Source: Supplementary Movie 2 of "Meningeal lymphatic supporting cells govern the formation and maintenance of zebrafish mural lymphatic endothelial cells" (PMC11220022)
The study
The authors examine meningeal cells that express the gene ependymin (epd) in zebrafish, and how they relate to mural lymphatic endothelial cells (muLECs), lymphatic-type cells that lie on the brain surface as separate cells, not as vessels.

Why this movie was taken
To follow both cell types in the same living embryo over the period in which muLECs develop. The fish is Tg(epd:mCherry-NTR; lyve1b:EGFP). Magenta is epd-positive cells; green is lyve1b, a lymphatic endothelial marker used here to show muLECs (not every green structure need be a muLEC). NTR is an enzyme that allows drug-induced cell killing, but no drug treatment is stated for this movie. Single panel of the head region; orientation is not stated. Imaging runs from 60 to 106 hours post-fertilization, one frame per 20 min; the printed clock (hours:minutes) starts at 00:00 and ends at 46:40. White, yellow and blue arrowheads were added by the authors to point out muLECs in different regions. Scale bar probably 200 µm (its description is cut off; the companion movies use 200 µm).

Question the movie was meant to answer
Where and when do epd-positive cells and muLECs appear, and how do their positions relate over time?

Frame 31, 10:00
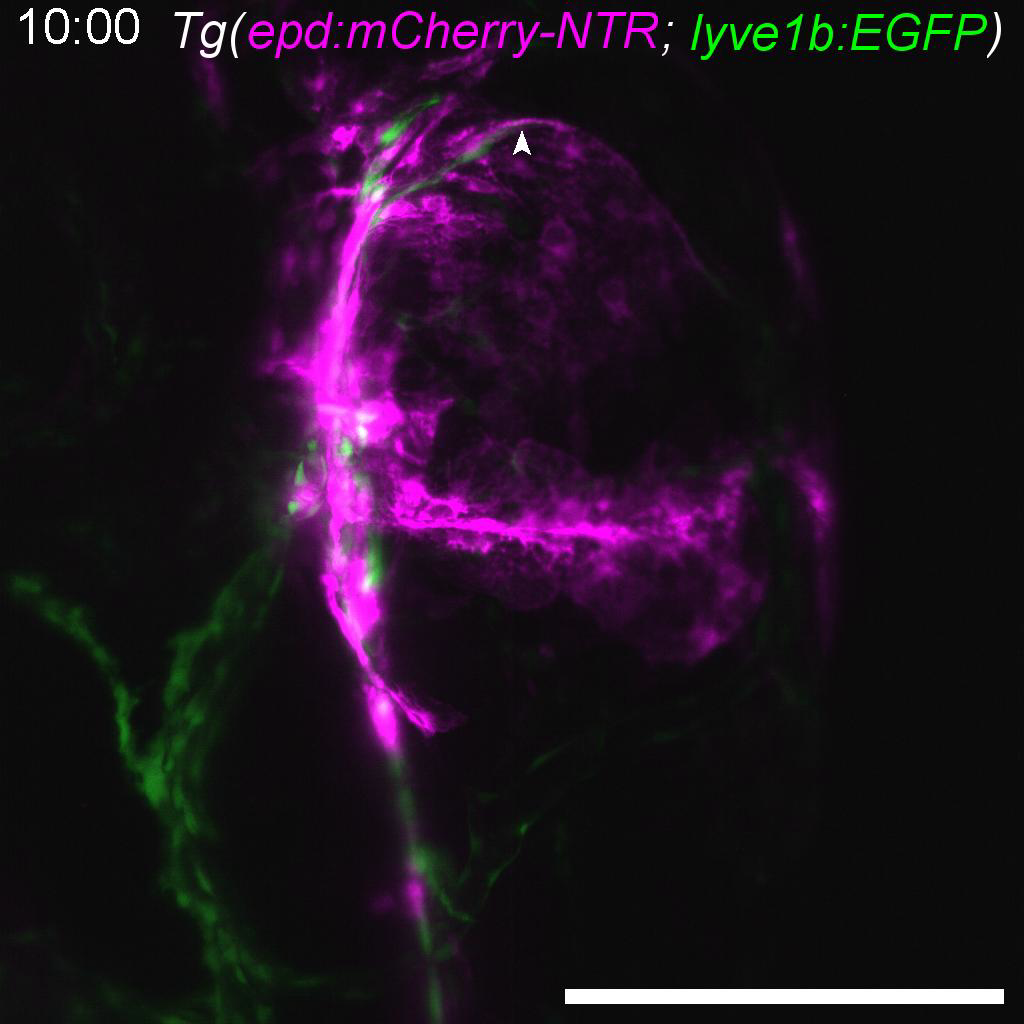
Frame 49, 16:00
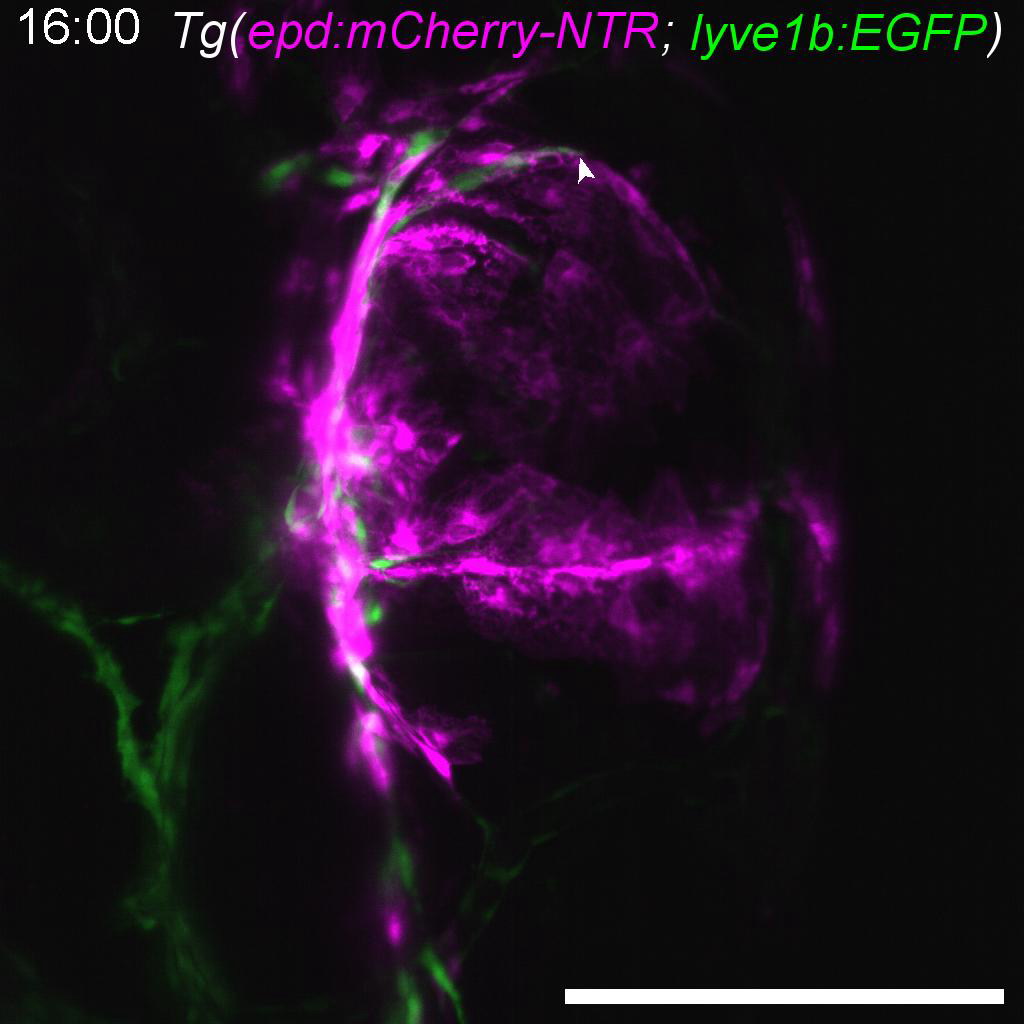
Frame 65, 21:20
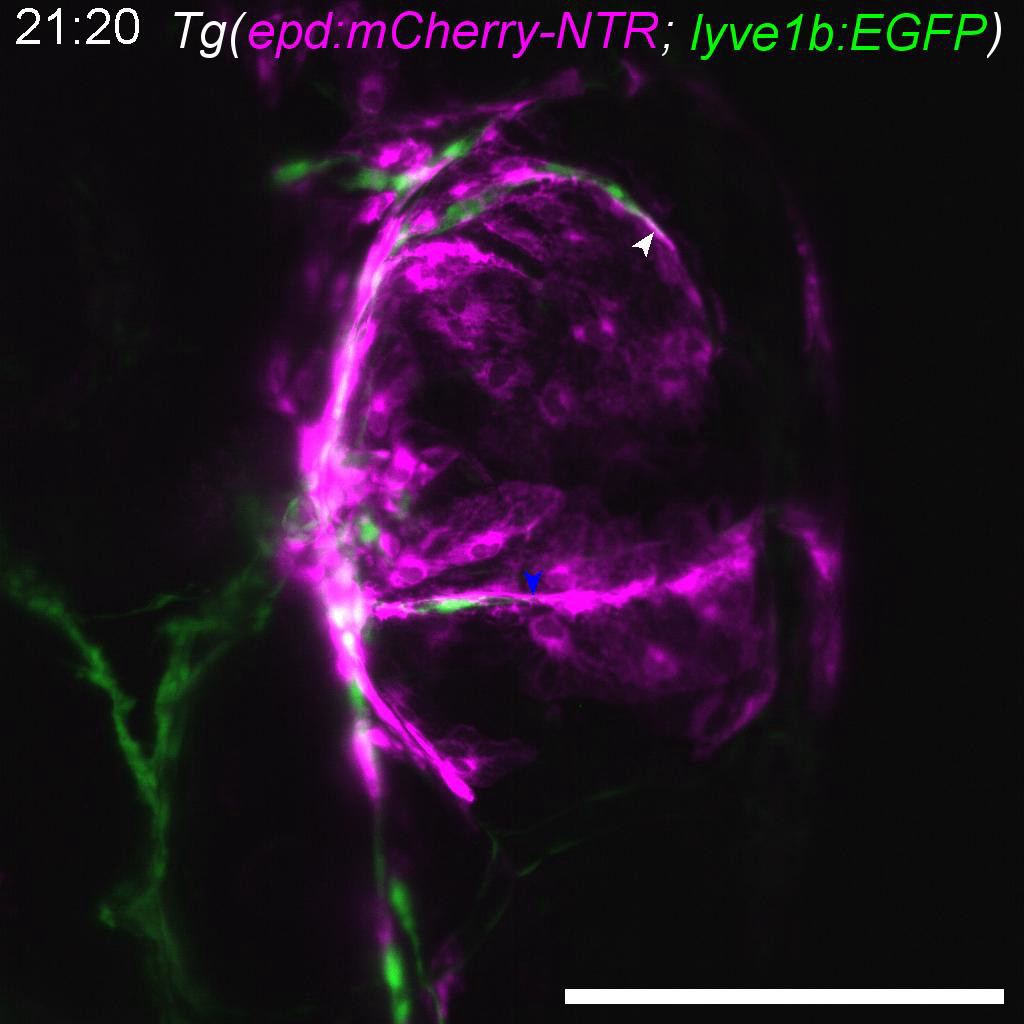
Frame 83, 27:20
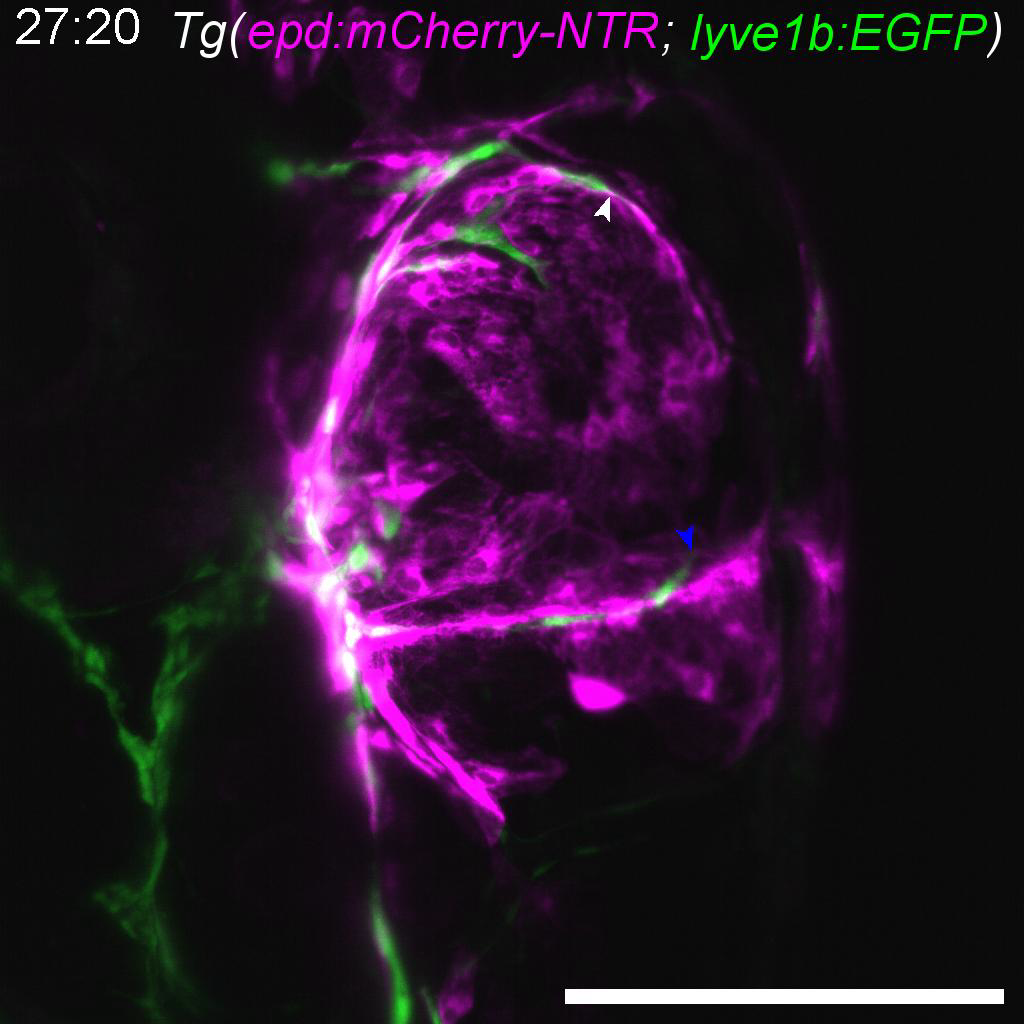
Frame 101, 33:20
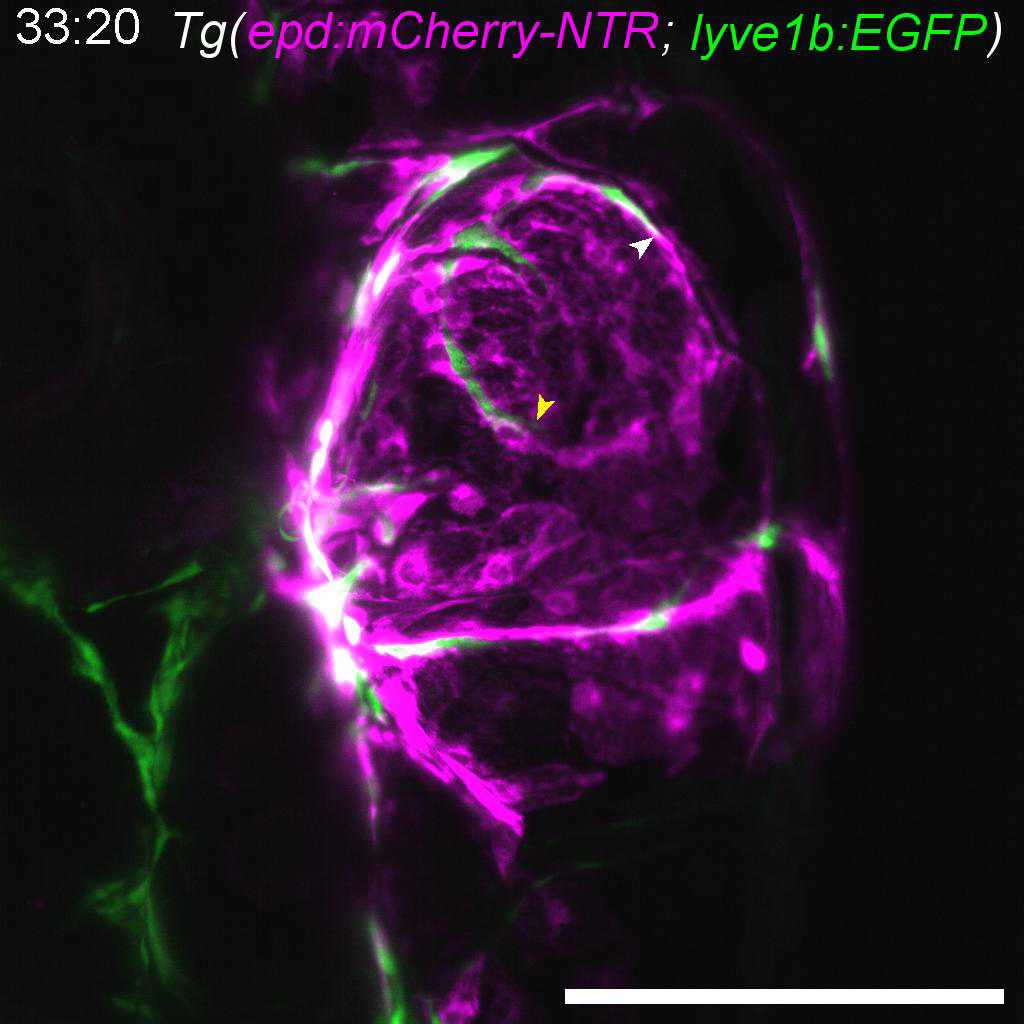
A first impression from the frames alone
One muLEC lineage switches between two parallel guides: it forks, keeps the epd branch, and its leading daughter later leaves the brightest epd line. Seen: at 16:00-18:00 the cell is forked, with one branch in line with the faint probable mesencephalic vein and one on the epd band. By 18:20-18:40 only the epd-side branch remains and the body follows it. From 27:20 the front cell bends about 10-15 µm (if the bar is 200 µm) to the tectal side, over only faint epd signal, and reaches the inner end that way. Known: earlier work places early muLECs along the mesencephalic vein. Inference: epd cells may be needed for entry or adhesion while a vein-linked cue can take over later, so 'muLECs follow epd cells' would be too simple. Only one lineage is available and depth is not resolved.

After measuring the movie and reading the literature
Brain lymphatic cell switches between two parallel paths
In one zebrafish embryo, one migrating lymphatic cell first reaches along a faint line that may be a vein, pulls that arm back, moves along a band of ependymin-positive cells instead, and one of its two daughters later finishes beside the faint line.

What cannot be tested comes first: there is no vessel reporter, no depth and only one published control embryo, so neither the identity of the second line nor any guidance by it is shown.

What is seen is one lineage (1 of 1 entering this band, one embryo). From about 13:00 the cell has a single process on the tectal side of the epd band. At 16:00 it adds a second process on the band. It is forked until 18:20; by 18:40 the first arm is gone and the body moves along the band. It divides at about 24:00-24:40. From about 27:00 one of the two daughters leaves the brightest epd line and reaches the midline on its tectal side; the other stays.

Averaging the green channel shows the second line: faint, straight, lyve1b-positive, present before entry and still there afterwards. At frames 48-55 the first arm is nearer this line than the epd ridge in 15 of 15 columns, though the search was centred on the line; free peak finding agrees at most columns. At x 720-740 the leading daughter is nearer the drift-shifted line (2-5 µm) than the ridge (8-15 µm) in 8 of 8 columns.

Some measurements go against a clean split. Earlier, at frames 42-46, the base of the arm lies on an epd cell; at the bend the daughter is on neither line; and epd is above background under both stretches. Epd contact is therefore probably kept at some level.

The line is probably a small vein: it meets the midline vessel, and Fig. 4f shows a similar crossing lyve1b structure at 72 hpf. Against this, the paper finds no kdrl vessel beside boundary muLECs at 5 dpf and states that vessels are absent there. 'Mesencephalic vein' is unproven as a name.

In the epd-ablated movie, 1 of 1 cell at the same entrance points along a similar line, advances slightly and retreats. That fits orientation without departure, but toxicity and debris are equally possible.

Earlier work shows these cells migrating along veins and continuing after contact with the MsV; the source allows vein-epd cooperation elsewhere. What is left as new is the order of events in one lineage at this boundary. It is a reason to image vessels there at 70-92 hpf, not evidence that the vein takes over.

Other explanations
1. One continuous epd sheet with thick and thin parts: for, epd is above background under both off-band stretches and the base of the first arm touches an epd cell; against, it does not predict a match with a separate lyve1b line. epd contact never lost: 50%, compatible with the seen path.
2. Ordinary exploration by a tip cell, one arm winning by chance, and the later bend set by the bulk of the epd patch: for, n = 1 and no perturbation; against, both the arm and the later path fall on the same pre-existing line; 40%.
3. Projection: line and band are one bundle or lie at depths that make the distances meaningless: the fork itself is real, since both arms leave one body; not tested; 20%.
4. Faint line is a process of a muLEC: against, it reaches towards the midline before entry and stays after the cell moved; 7%.
5. Compression or drift artefact: against, seen in single frames and averages with steady slope while tissue drifts; under 3%.

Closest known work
Nearest: PMC5457137 (van Lessen 2017; opened, passages): sprouts leave the choroidal plexus, divide, and continue migrating after contacting the MsV. Same: vein-associated migration with division. Left as new: an arm first on a faint vein-like line, its withdrawal in favour of the epd band, and one daughter's later return, at a boundary said to lack vessels.
PMC11220022 (source; opened): same movie; epd guidance without vessels here; fork and second line not described.
PMC5423774 (opened, passages): cells migrate from the plexus generally along kdrl+ vessels; no epd.
PMC11252342 (opened, passages): migration along MsV filmed; egfl7 mutant cells stall near the plexus; no choice between guides.
PMC12047863 (preprint; opened, passages): epd cells align with meningeal vessels; no switch in the passages read.
PMC9042226 (opened, passages): arterial mural cells guide and sustain trunk lymphatic cells; analogue elsewhere.
PMC13565364 (review; keyword search only): no relevant passage.

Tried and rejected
Fork as two overlapping cells: rejected, both arms join one body. Faint line as noise: rejected (eight windows). Single-column line picks fail where the arrowhead, the cell or texture intrudes (e.g. 3 of 10 columns at frames 48-50), so robust fits were used. Fixed-slope extrapolation in a check replaced by drift-shifted pre-arrival positions. Line tracing in Movie 3 too noisy for a collinearity number; the edge threshold finds no cell edge in several frames from 116 on. Fig. 4h not usable as proof that the line survives ablation.

